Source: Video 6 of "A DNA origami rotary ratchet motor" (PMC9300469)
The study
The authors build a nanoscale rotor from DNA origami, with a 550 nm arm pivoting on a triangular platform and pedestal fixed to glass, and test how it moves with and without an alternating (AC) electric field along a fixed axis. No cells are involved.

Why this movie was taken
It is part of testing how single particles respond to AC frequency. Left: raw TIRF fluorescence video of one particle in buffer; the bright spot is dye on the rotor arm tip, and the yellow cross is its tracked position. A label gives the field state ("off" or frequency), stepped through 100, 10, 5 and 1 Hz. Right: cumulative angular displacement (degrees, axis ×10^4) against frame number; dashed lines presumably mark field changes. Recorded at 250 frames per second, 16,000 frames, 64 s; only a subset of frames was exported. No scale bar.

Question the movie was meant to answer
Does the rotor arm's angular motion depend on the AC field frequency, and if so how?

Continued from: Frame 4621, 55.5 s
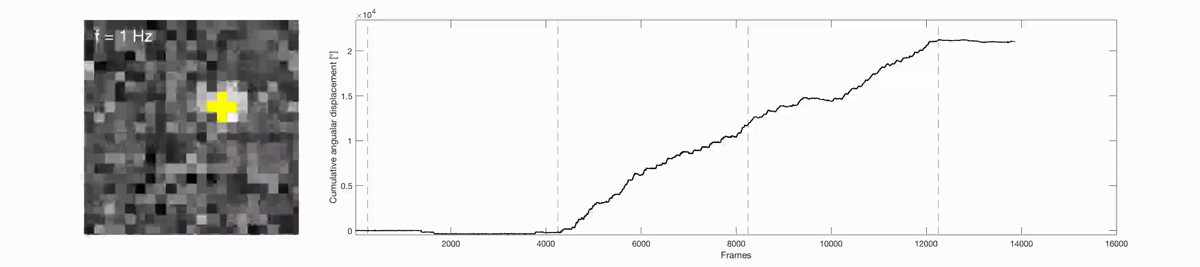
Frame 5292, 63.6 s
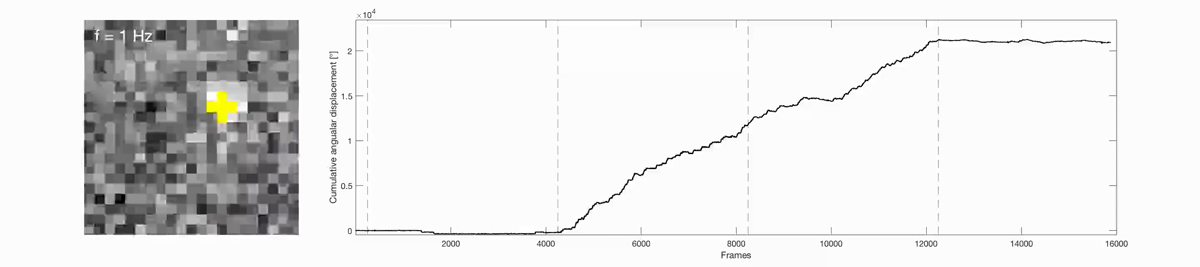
The rotor arm gains no lasting rotation over the last eight 1 Hz cycles, so the whole 1 Hz block nets less than one turn, slightly backward. The cumulative angle only undulates by roughly 200 to 300° near 21,000°. About 15 cycles at the 5 or 10 Hz yields would have given three to five turns, so rectification has failed.

Every tracked position of the dye-labelled tip lies on the same side, within about 50° of one angle, with the scatter it had while waiting at 100 Hz. Its position shows no rhythm at the field frequency, whereas at 5 Hz it clearly alternated with the reversals. The arm therefore rests in one well and does not visibly rock with the field. No crossing accompanies the undulations, so they are probably small motions and counting errors rather than full hops.

For this particle, net turning does depend on frequency: nearly none at 100 Hz, about 2 turns per second at 10 Hz, 1.6 at 5 Hz and none at 1 Hz. The 1 Hz field may be weakened, perhaps by ionic screening near the electrodes, or the arm may have become sticky. Because 1 Hz came last, only a return to 10 Hz would separate these.

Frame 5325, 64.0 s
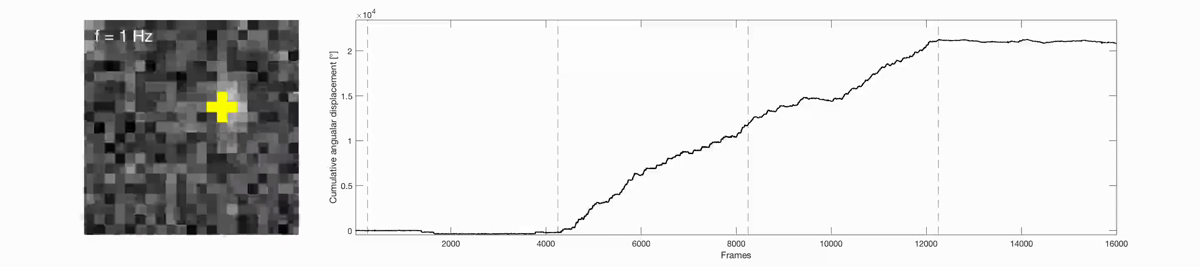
The rotor ends the recording nearly still. Over about 0.4 s, a little under half a 1 Hz cycle, the dye-labelled tip stays in one place to within roughly the localisation noise, and the cumulative angle remains near 21,000°. Any slight dip at the end is too small to count as a backward hop.

At 5 or 10 Hz the tip often crossed its range within 0.1 s, so the arm could have made a large swing in this time, but no snapshot shows one. That fits an arm resting in a favoured well. The field could also be holding it there, because the interval may fall largely within one half-cycle, and a transient contact would look the same. The roughly 58 net turns made at 10 and 5 Hz are neither added to nor undone, and the recording ends without a return to a faster field to test whether the motor could restart.

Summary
The machine is a DNA origami arm that pivots on a platform fixed to glass. It has no fuel: water buffets it, and an alternating field pushes its charged DNA back and forth. In this movie the arm waits at two angles about half a turn apart, so its energy landscape probably has two opposite wells. In a related DNA rotor, two such wells and a field axis misaligned with them create unequal barriers, so rocking is rectified into one-way rotation, as in a Brownian ratchet (PMC11066961). That is probably the mechanism here.

With the field off (about 0 to 1 s) the arm stayed in one well. At 100 Hz (1 to 17 s) it made three half-turn hops between the wells, near 5.4, 6.6 and 15.1 s, in both counted directions, and netted about half a turn backward. At 10 Hz (17 to 33 s) it turned persistently one way, about 33 turns in bursts and pauses. At 5 Hz (33 to 49 s) it kept that direction for about 26 more turns, with an idle stretch between 38 and 40 s when it rocked on one side and the count sagged by about one turn. At 1 Hz (49 to 64 s) it stayed in one well, apart from one brief excursion seen at 54.9 s, and netted less than one turn.

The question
For this particle, net rotation depends on field frequency and is greatest at intermediate values: almost none at 100 Hz, about 2 turns per second at 10 Hz, 1.6 at 5 Hz and almost none at 1 Hz. The traces at 20.5 s, 33.7 s, 43.6 s and 64.0 s show this best, and the tip's changing position confirms real sweeping at 10 and 5 Hz. At 5 and 10 Hz the tip's position oscillates with the field; at 1 Hz no oscillation is detectable.

The answer is clear for the onset of turning at 10 Hz but partial overall, because there is one particle and one descending sweep. In the sister recording of the same sweep, another particle turns the opposite way at 10 and 5 Hz and also gains almost nothing at 1 Hz, although its arm still hops between angles. That makes sticking a less likely explanation for the 1 Hz stall, but 1 Hz came last in both. The energy barriers are inferred, and the brief field-free baseline barely tests free diffusion.

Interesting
1. The arm gains about 0.2 turn per cycle at 10 Hz and 0.3 at 5 Hz, although it turns faster per second at 10 Hz. Longer half-cycles may let more strokes clear a barrier. Confidence is moderate, because yield varies greatly within each block. Randomised, repeated frequencies between 1 and 100 Hz on many particles would test it.

2. The 1 Hz arm does not follow the field: its scatter, just over 20°, is like that of the waits at 100 Hz, and no swing recurs with the reversals. A ratchet that merely slowed with frequency, keeping its yield per cycle, would have gained three to five turns. The field may be screened by ions or electrode charging at low frequency, which is a guess. Confidence in the missing response is high and in its cause low. Measuring the field in the chamber, and returning to 10 Hz, would test it.

3. The arm has two kinds of idleness. Between 38 and 40 s at 5 Hz it rocks over roughly 90° on one side without being seen to cross; at 1 Hz it barely moves. The first is probably a run of failed cycles, with thermal chance deciding which strokes clear the barrier. Confidence is moderate, since brief crossings between snapshots could be missed. Pause-length statistics from every frame, at different field strengths, would help to tell chance from transient contacts.

